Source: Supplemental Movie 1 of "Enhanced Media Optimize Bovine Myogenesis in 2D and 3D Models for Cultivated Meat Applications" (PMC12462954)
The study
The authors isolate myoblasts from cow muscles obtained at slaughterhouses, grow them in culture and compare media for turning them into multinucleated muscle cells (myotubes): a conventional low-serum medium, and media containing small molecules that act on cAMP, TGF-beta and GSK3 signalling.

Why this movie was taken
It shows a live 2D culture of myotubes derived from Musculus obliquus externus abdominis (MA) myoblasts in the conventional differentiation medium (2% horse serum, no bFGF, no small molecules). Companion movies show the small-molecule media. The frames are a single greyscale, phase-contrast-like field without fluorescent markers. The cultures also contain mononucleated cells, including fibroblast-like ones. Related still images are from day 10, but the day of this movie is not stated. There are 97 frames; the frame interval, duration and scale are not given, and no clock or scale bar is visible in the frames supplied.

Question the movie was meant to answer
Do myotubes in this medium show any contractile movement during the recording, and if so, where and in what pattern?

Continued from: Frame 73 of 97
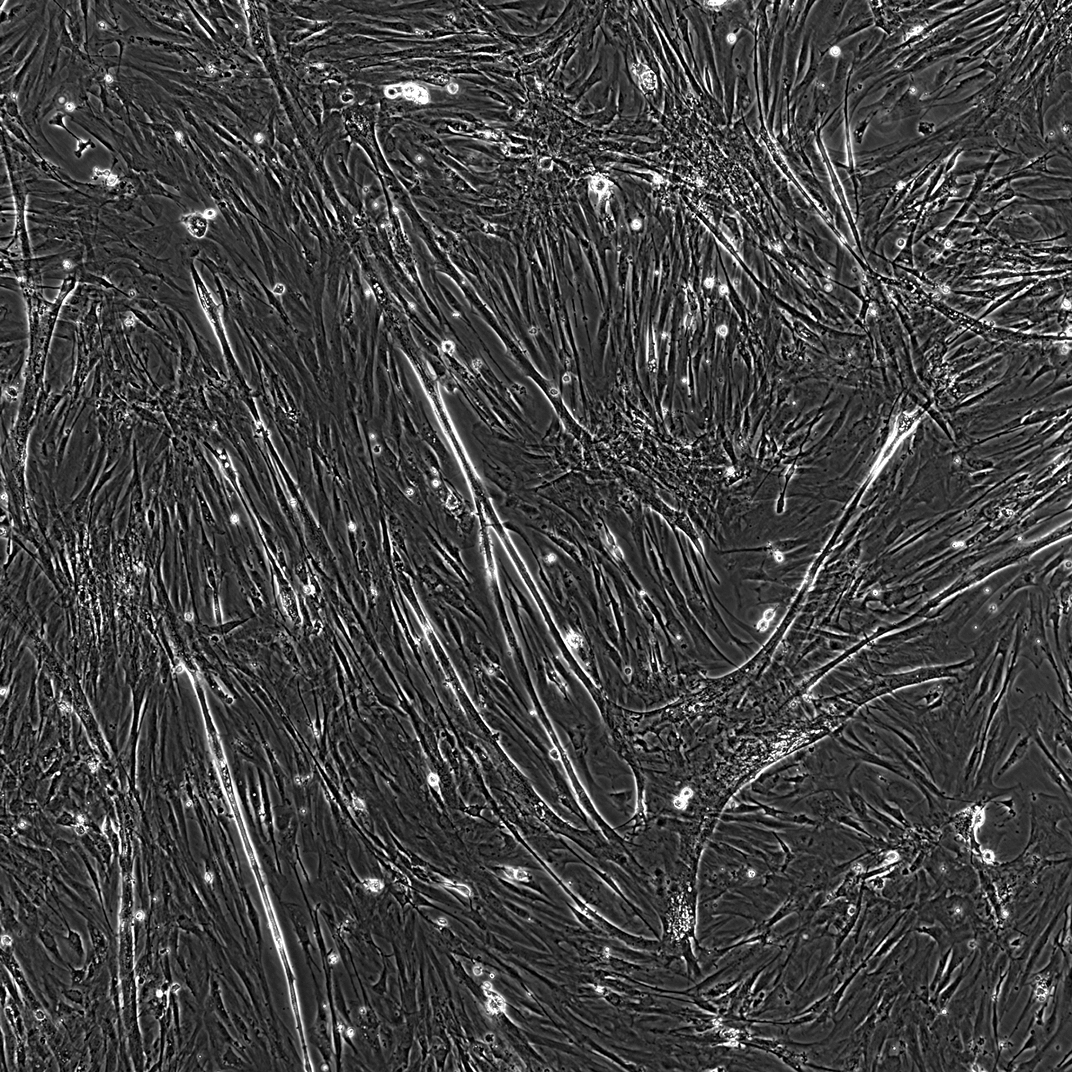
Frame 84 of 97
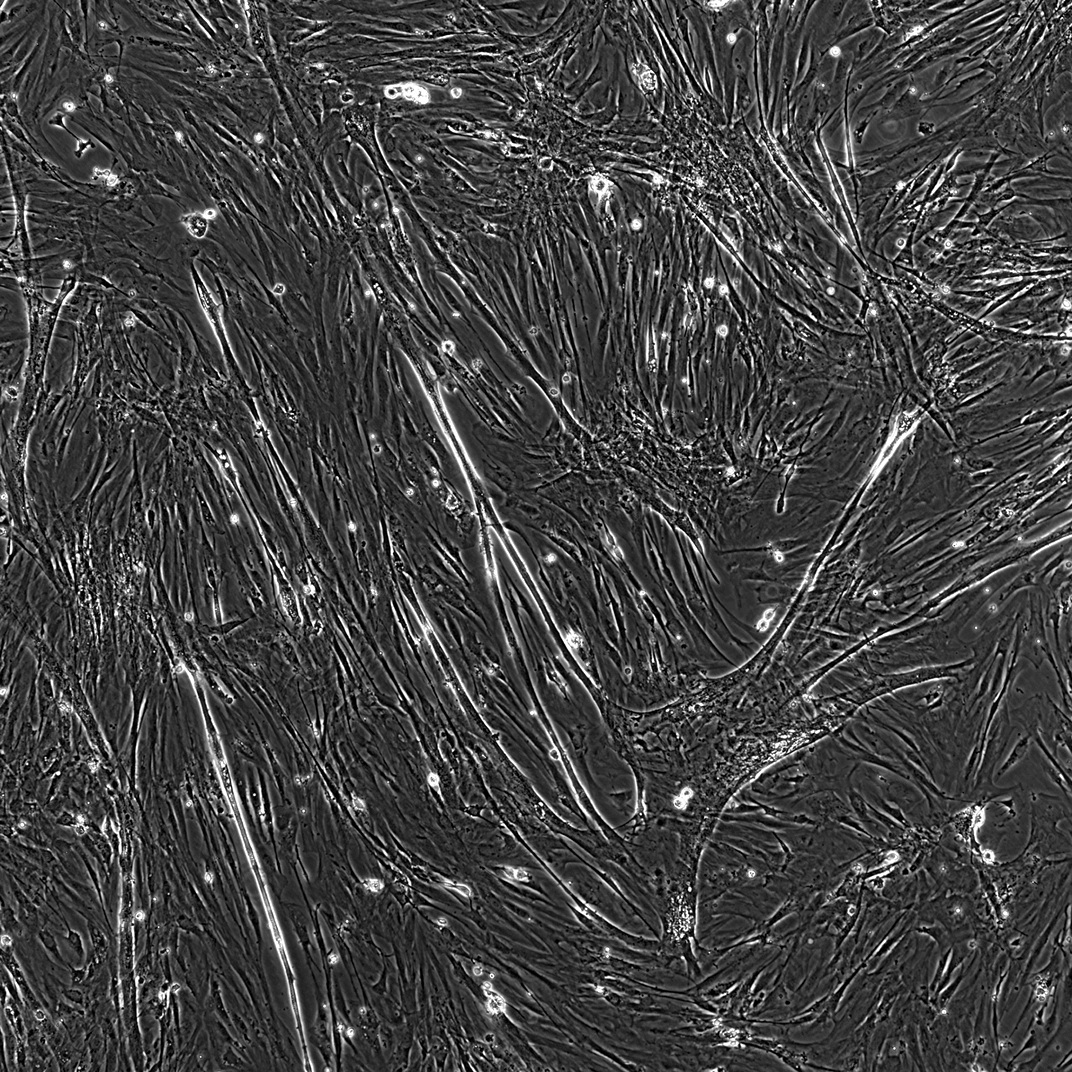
The myotubes stay mechanically silent. The gap-spanning strand, the granular structure it joins and the long paired myotubes all keep their length and anchorage, so no calcium-triggered shortening is strong enough to show.

The small round body beside the bright upper cell cluster advances by roughly another half of its own diameter, and loose bodies throughout the field glide the same way, some of the blurred ones further, while the adherent cells beneath them stay fixed. Different distances along one direction fit bodies carried at different heights in slowly flowing medium. The drift also serves as an internal check: the recording registers small displacements, so the myotubes' stillness is not a frozen image. Only twitches too slight to move a cell's edge, or completed between two successive frames, could be missed, and the cause of the silence remains unresolved.

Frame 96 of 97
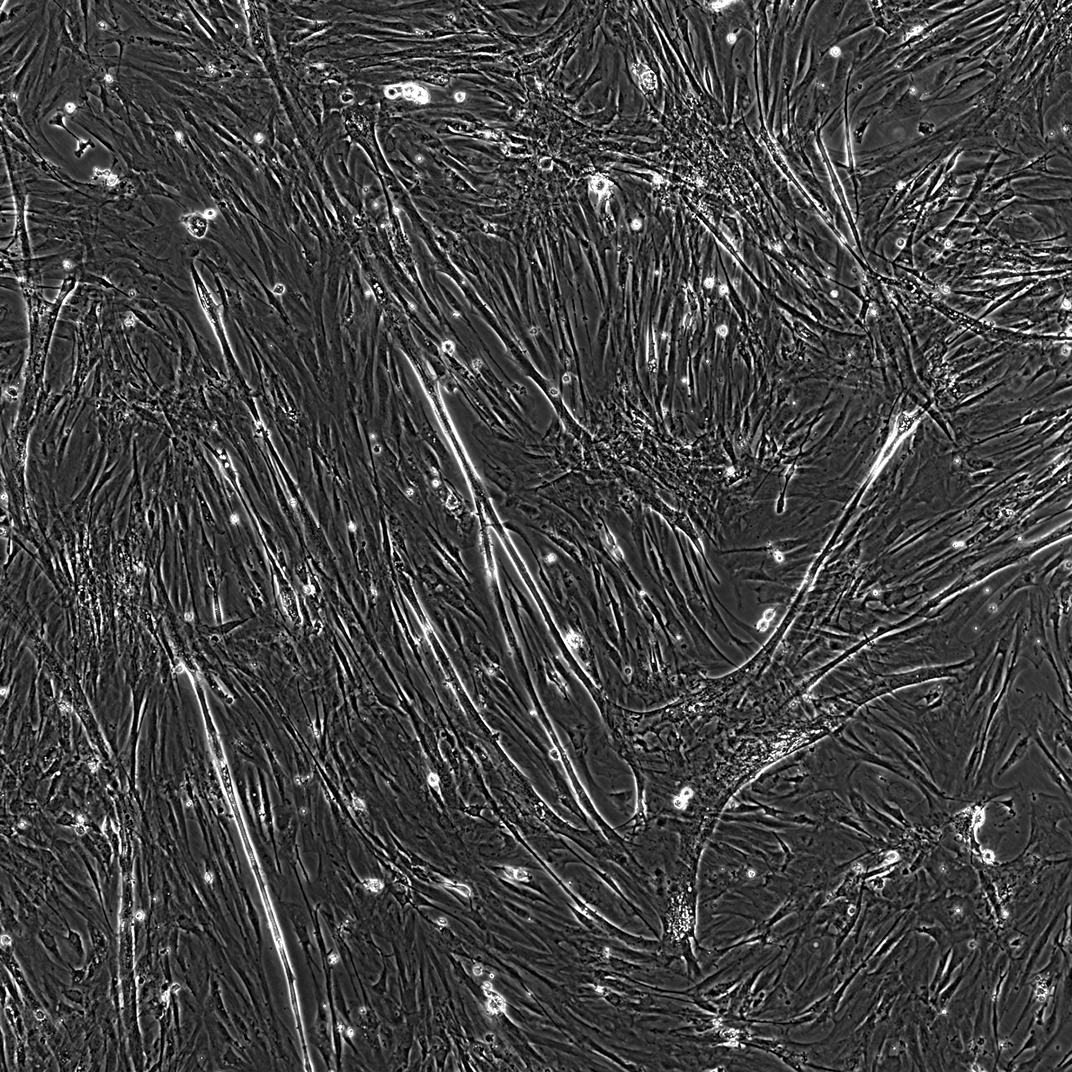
The myotubes remain mechanically silent to the end of the recording. The gap-spanning strand, the granular structure and the long paired myotubes keep their lengths and anchorage, and the spindle cells around them are not tugged. Loose bodies across the field keep gliding in their single shared direction. One of them, carried over several of its own diameters since the start, now overlies a stationary round cell without displacing it. Motion that never reverses and leaves adherent cells in place fits drift in the medium, not the shortening and recoil of muscle.

For the movie's question, no myotube in this field shows contraction, so there is no pattern to locate. In the companion movies of the small-molecule media, by contrast, myotubes and their granular junctions jerk back and forth many times within the same number of frames, with displacements tens of times larger than any residual movement here; such activity would have been obvious. The cells here have probably fused and hold steady tension, but spontaneous calcium-triggered shortening is absent at this sensitivity. In mouse C2C12 cultures too, myotubes under conventional differentiation rarely contract robustly or show ordered sarcomeres (PMC4650824). Whether these bovine cells lack sarcomeres, calcium release or excitation needs stimulation, calcium imaging or sarcomere staining.

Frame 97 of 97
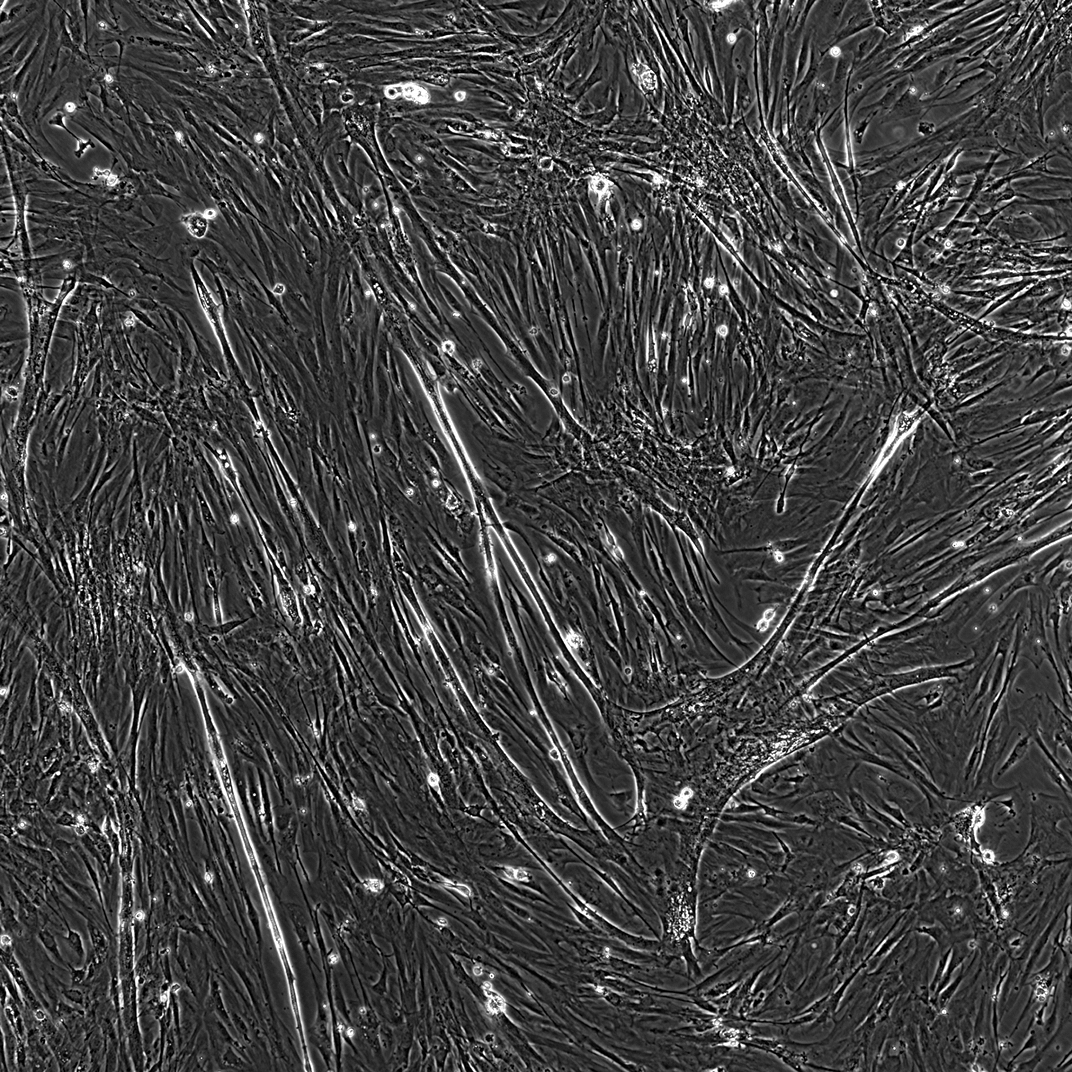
The myotubes end the recording at rest, with no contraction visible in this last single-frame step. The gap-spanning strand, the branched granular structure with its arms, and the long paired myotubes keep the same outlines and attachments, and the rounded cells on and beside them are not jostled. Because these two frames are consecutive, a twitch under way in either should have displaced a myotube or its neighbours, unless it was very small.

The myotubes probably still carry steady tension balanced by their adhesions, without a visible phasic shortening. The conclusion for this field is unchanged: no spontaneous contraction was detected in any frame, and whether the cause is immature contractile machinery or lack of excitation stays open.

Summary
Low-serum medium lets bovine myoblasts leave growth and fuse, as known from other myogenic cultures. The resulting myotubes twitch only if excitation, calcium release and ordered sarcomeres work together. In this field, probable myotubes were already present at frame 1: long, thick, refractile cells, some paired, lying among swirling tracts of spindle cells. One strand crossed a sparse gap to a broad, granular, multi-armed structure.

In every one of the 97 frames these cells kept their length, curvature and attachments, to well under one per cent of a myotube's width, and no neighbour was tugged. Their straightness suggests steady tension balanced by adhesions, without a visible rise and fall in force. No fusion, detachment or clear migration was seen either, so the recording is probably short relative to differentiation. The only clear motion was in the medium: loose round bodies across the whole field, and a bright cluster entering at its upper edge, glided in one shared direction from the first frame to the last. Tracked bodies covered about 3 to 8 per cent of the field's width. The frame interval is unknown, so none of this can be given in minutes.

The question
No myotube showed contractile movement in any frame, so there is no location or pattern to report. The evidence is the unchanged gap-spanning strand, granular structure and paired myotubes throughout all 97 frames. The drifting bodies show that displacements were detectable, and the companion movies of the small-molecule media show what contraction looks like: myotubes and the granular junctions where they meet jerk back and forth repeatedly, tens of times further than any residual movement here.

For this field the answer is no, within the limits of the recording; only twitches completed between two successive frames, or too slight to move a cell's edge, could be missed. The contrast with the companions fits a weaker contractile outcome in the conventional medium, but one field per medium, with unstated frame intervals, cannot establish that. Nor can stillness say whether sarcomeres, calcium release or excitation is lacking. In mouse C2C12 cultures, conventionally differentiated myotubes rarely contract robustly or show ordered sarcomeres (PMC4650824), which makes immaturity plausible here.

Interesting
1. The multi-armed structure has smooth, concave edges between its arms, beside sparse areas. This could be a branched myotube or a multicellular aggregate pulling on anchored strands. In one contractile companion, similar granular junctions are where movement is strongest, so they may be contractile hubs (shape clear, identity uncertain). Myosin heavy chain and nuclear staining would identify it, and laser cutting of one arm would reveal recoil.

2. Loose bodies far apart drift in the same direction throughout, covering distances that differ about threefold, while adherent cells stay still; some sharpen as they travel. Slow flow of medium, with bodies at different heights and some settling, is likely (fairly confident), whereas muscle pull should reverse. Added inert beads imaged at known heights would test this.

3. Many long myotubes run parallel to neighbouring spindle-cell tracts. Local alignment might guide fusion, or myotubes might align their neighbours (alignment clear, cause speculative). Earlier time-lapse with labelled myoblasts and fibroblasts, or culture on grooved surfaces, could separate these.

